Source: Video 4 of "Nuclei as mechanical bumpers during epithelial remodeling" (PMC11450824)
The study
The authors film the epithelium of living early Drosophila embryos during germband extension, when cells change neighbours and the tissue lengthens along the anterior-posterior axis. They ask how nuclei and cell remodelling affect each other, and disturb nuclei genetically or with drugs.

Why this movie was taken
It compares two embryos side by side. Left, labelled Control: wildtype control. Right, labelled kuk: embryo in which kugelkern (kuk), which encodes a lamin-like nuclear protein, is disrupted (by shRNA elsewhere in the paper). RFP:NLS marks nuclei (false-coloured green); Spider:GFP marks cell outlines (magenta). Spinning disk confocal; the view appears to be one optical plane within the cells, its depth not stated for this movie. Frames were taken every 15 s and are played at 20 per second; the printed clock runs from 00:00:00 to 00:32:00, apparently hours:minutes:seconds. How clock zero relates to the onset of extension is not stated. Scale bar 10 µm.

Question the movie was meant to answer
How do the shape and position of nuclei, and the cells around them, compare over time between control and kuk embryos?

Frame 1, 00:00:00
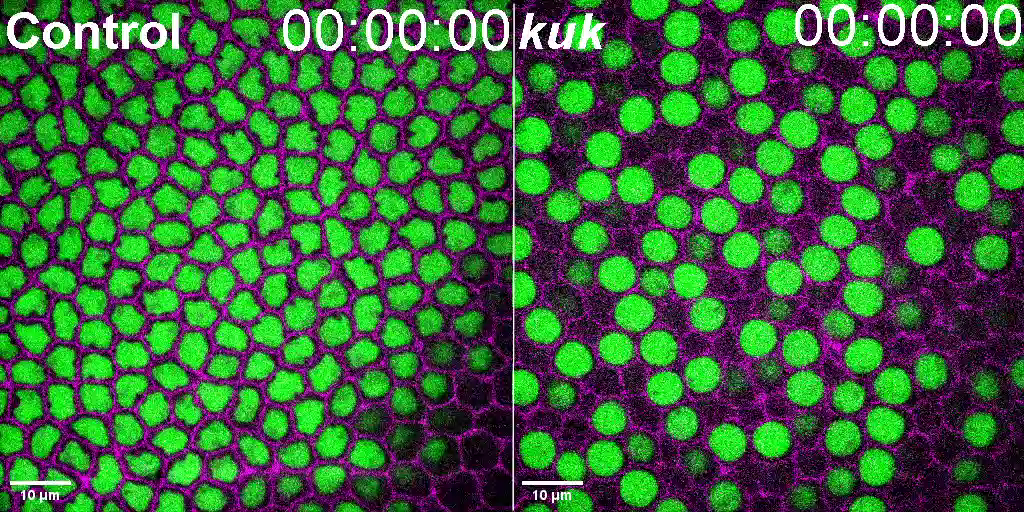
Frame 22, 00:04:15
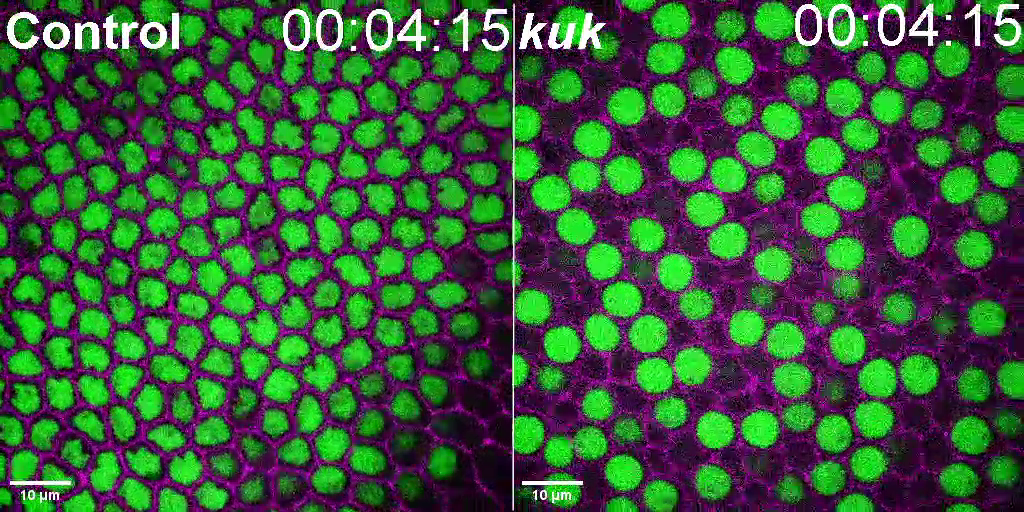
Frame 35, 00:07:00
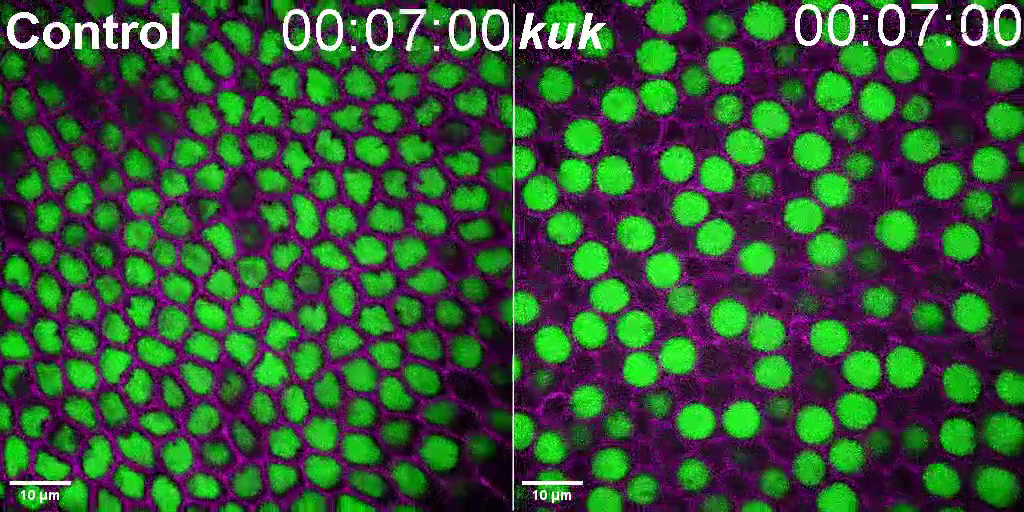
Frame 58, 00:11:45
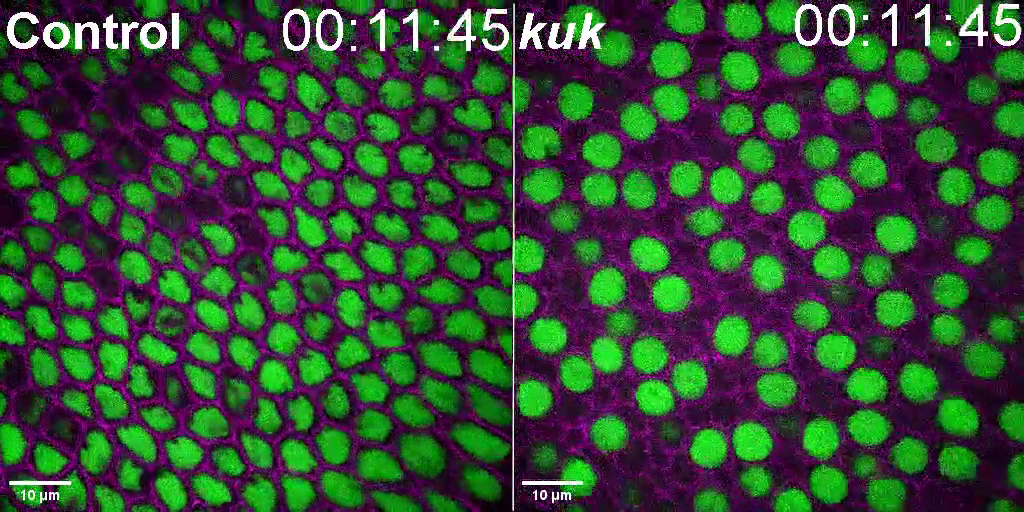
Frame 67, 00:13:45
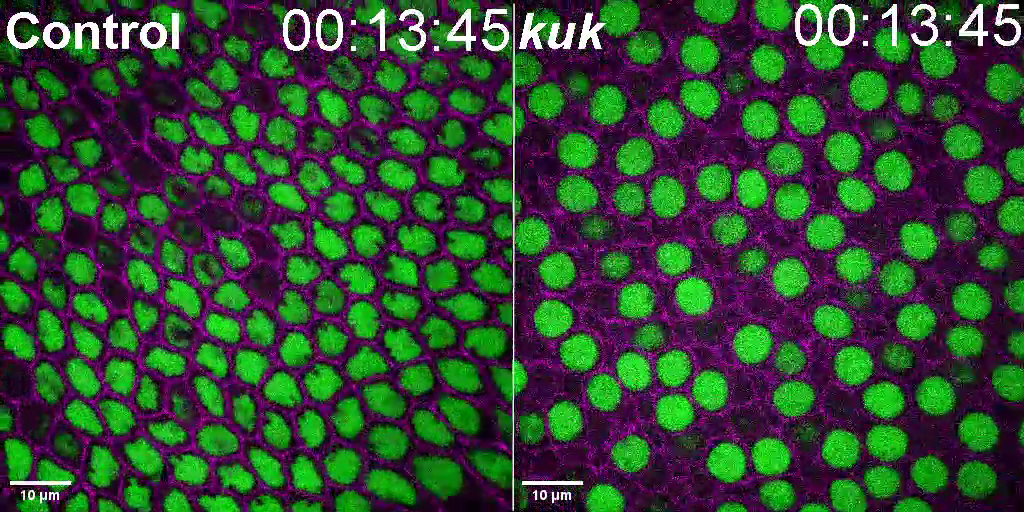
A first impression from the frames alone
Kuk nuclei seem to prop their cells open: the cell narrows with or after nuclear exit. Seen: cells around full kuk nuclei are about twice as broad in section as cells without one. Two cells of about 45 µm² lost only about 15-20% of their area while their nuclear profiles vanished, and cells vacated by about 4 min were near half their area by about 7 min. Cells gaining a nucleus widen. Inference: the nucleus sets local cell width, and neighbours take up the space afterwards. That is the reverse of the common idea that lateral squeezing at the nuclear level drives the nucleus along the cell axis. The order is seen in only a few cells in one embryo, and forces at other depths are hidden.

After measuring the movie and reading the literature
Round nuclei carry a cell bulge with them
In one fly embryo with disrupted Kugelkern, cells were about twice as broad at a level holding a full nucleus as at a level without one, and narrowed in 9 of 11 measurable nuclear exits, but the timing does not show that the nucleus had been propping the cell open, because a long cell bulge sliding through a single viewing plane would look much the same.

The first reader saw that kuk cells are broad where they hold a nucleus and narrow when it leaves the plane. In this one embryo that is so. Cells with a full nuclear profile measured 47-49 µm² and cells with none 21-23 µm² in the first ten minutes; control cells showed no such difference at first and a weaker one later. Nine of eleven measurable exits narrowed and fourteen of fourteen entries widened. In seven of eight clean exits, chosen by eye, narrowing continued after the nucleus had gone.

The proposed meaning is that the nucleus props the cell and the cell closes afterwards. The tests that would decide this, tracking in depth over time and moving a nucleus, cannot be done on one-plane movies, and I did not count order event by event. Pooled timing does not support late closing. If cells closed late, a cell losing its nucleus should be wider than one gaining a nucleus at the same nuclear profile. In 51 cells the effect ran the other way (+0.26, 0.09 to 0.45), while delaying the area traces by one minute made it clearly negative. Over the whole movie it included zero. Rates of change correlated best at zero lag.

A simple geometry would account for most of this. The paper plots kuk cell area along the cell axis: by eye, about 48 µm² at the nuclear midplane, about 32 at the nuclear edge and 20-22 further off. As nucleus and bulge slide through one plane, the nucleus disappears while the taper is still passing. This is inference.

Some measurements go against it. Exiting cells were narrower than entering cells at the same profile, which age may explain but which also fits narrowing ahead of exit. Cell area stayed flat early in exit, and in control one measure gave a lag of 38 s. Glow among empty cells showed no steady taper. Squeezing as the driver therefore remains open, as do shorter leads or lags.

Part of the interpretation stands: the authors show that rounder, deformation-resistant kuk nuclei go with a larger bulge and say neighbours are affected. That neighbours take vacated space was not confirmed; their summed area rose in four of eight exits and fell in four.

The static link repeats in both other movies measured; the lag test was informative in only one. The finding is real, its static half is published, and its claimed order is not supported.

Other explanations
(a) Nucleus props the cell, which closes a minute or more late (about 10%). For: 7 of 8 clean exits kept narrowing after the profile vanished; flat area early in exit; control mean-green lag of 38 s. Against: pooled coefficient has the wrong sign early and would be negative with a one-minute lag. Neighbours taking the space was not confirmed: at exits the neighbour sum rose in 4 of 8 and fell in 4 of 8 (median -0.8 µm²); at entries it rose in 6 of 10, not the fall expected if neighbours yielded. Both are small samples.
(b) Lateral narrowing leads and helps expel the nucleus (about 20%). For: positive early coefficient in kuk (+0.26) and in control (+0.53, 0.21 to 0.83); exits narrower than entries at the same profile. Against: cross-correlation peaks at zero; median area is flat while the nuclear profile already shrinks; whole-movie coefficients include zero. Not settled.
(c) Focus drift, tilt, bleaching or segmentation as the main cause (about 5%). Exits and entries overlap in time; 2 of 59 steps had a common shift beyond 3 standard errors; green was normalised. Forcing nuclear cores into one basin could couple the two signals at zero lag, and I did not rerun timing without it, but it cannot cause narrowing after the nucleus has gone; outlines followed visible membranes.
(d) General narrowing of nucleus-free cells contributes: stay-empty cells fell to 0.85 in 8 min, exits to 0.68.

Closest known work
PMC11450824 (opened; source, nearest): same static result, a cell bulge centred on the nucleus and larger in kuk. It averages over time and gives no order of events. PMC8570695 (opened, selected passages): in mouse lung epithelium, cross-sectional area variability is generated primarily by distribution and movement of nuclei; different tissue, no lag test in those passages. PMC12697561 (opened; keyword search found no match, abstract seen): microtubules and nuclear dispersion in the germband. PMC7538155 (abstract only): nuclear crowding in zebrafish retina. Pilot et al. 2006, cited by the source for kuk dispersion and irregular areas: not opened. Left as new: only the pooled timing in one embryo, no detectable lag of a minute.

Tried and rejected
Mean green as a depth proxy: kuk lag 23 s (-30 to 42), uninformative; control 38 s (28 to 47) over the whole movie, against my reading. In the kuk hysteresis test it gave 9.7 (-2.3 to 23.8), turning to -20.6 (-33.2 to -7.4) with a 60 s delay. Residual glow among empty cells: areas 23.1, 18.6, 17.8, 19.2, 28.9 by quintile, not monotonic. V9: 0.29 (-0.14 to 0.68), and the imposed delay was not detected (0.02, -0.52 to 0.46), so uninformative. V6: -0.23 (-0.89 to 0.24), with imposed delay -1.36 (-1.97 to -0.77); over-segmented. Control whole movie 0.05 (-0.17 to 0.24). Not run: per-event lead or lag count, and timing without the nuclear-core constraint.

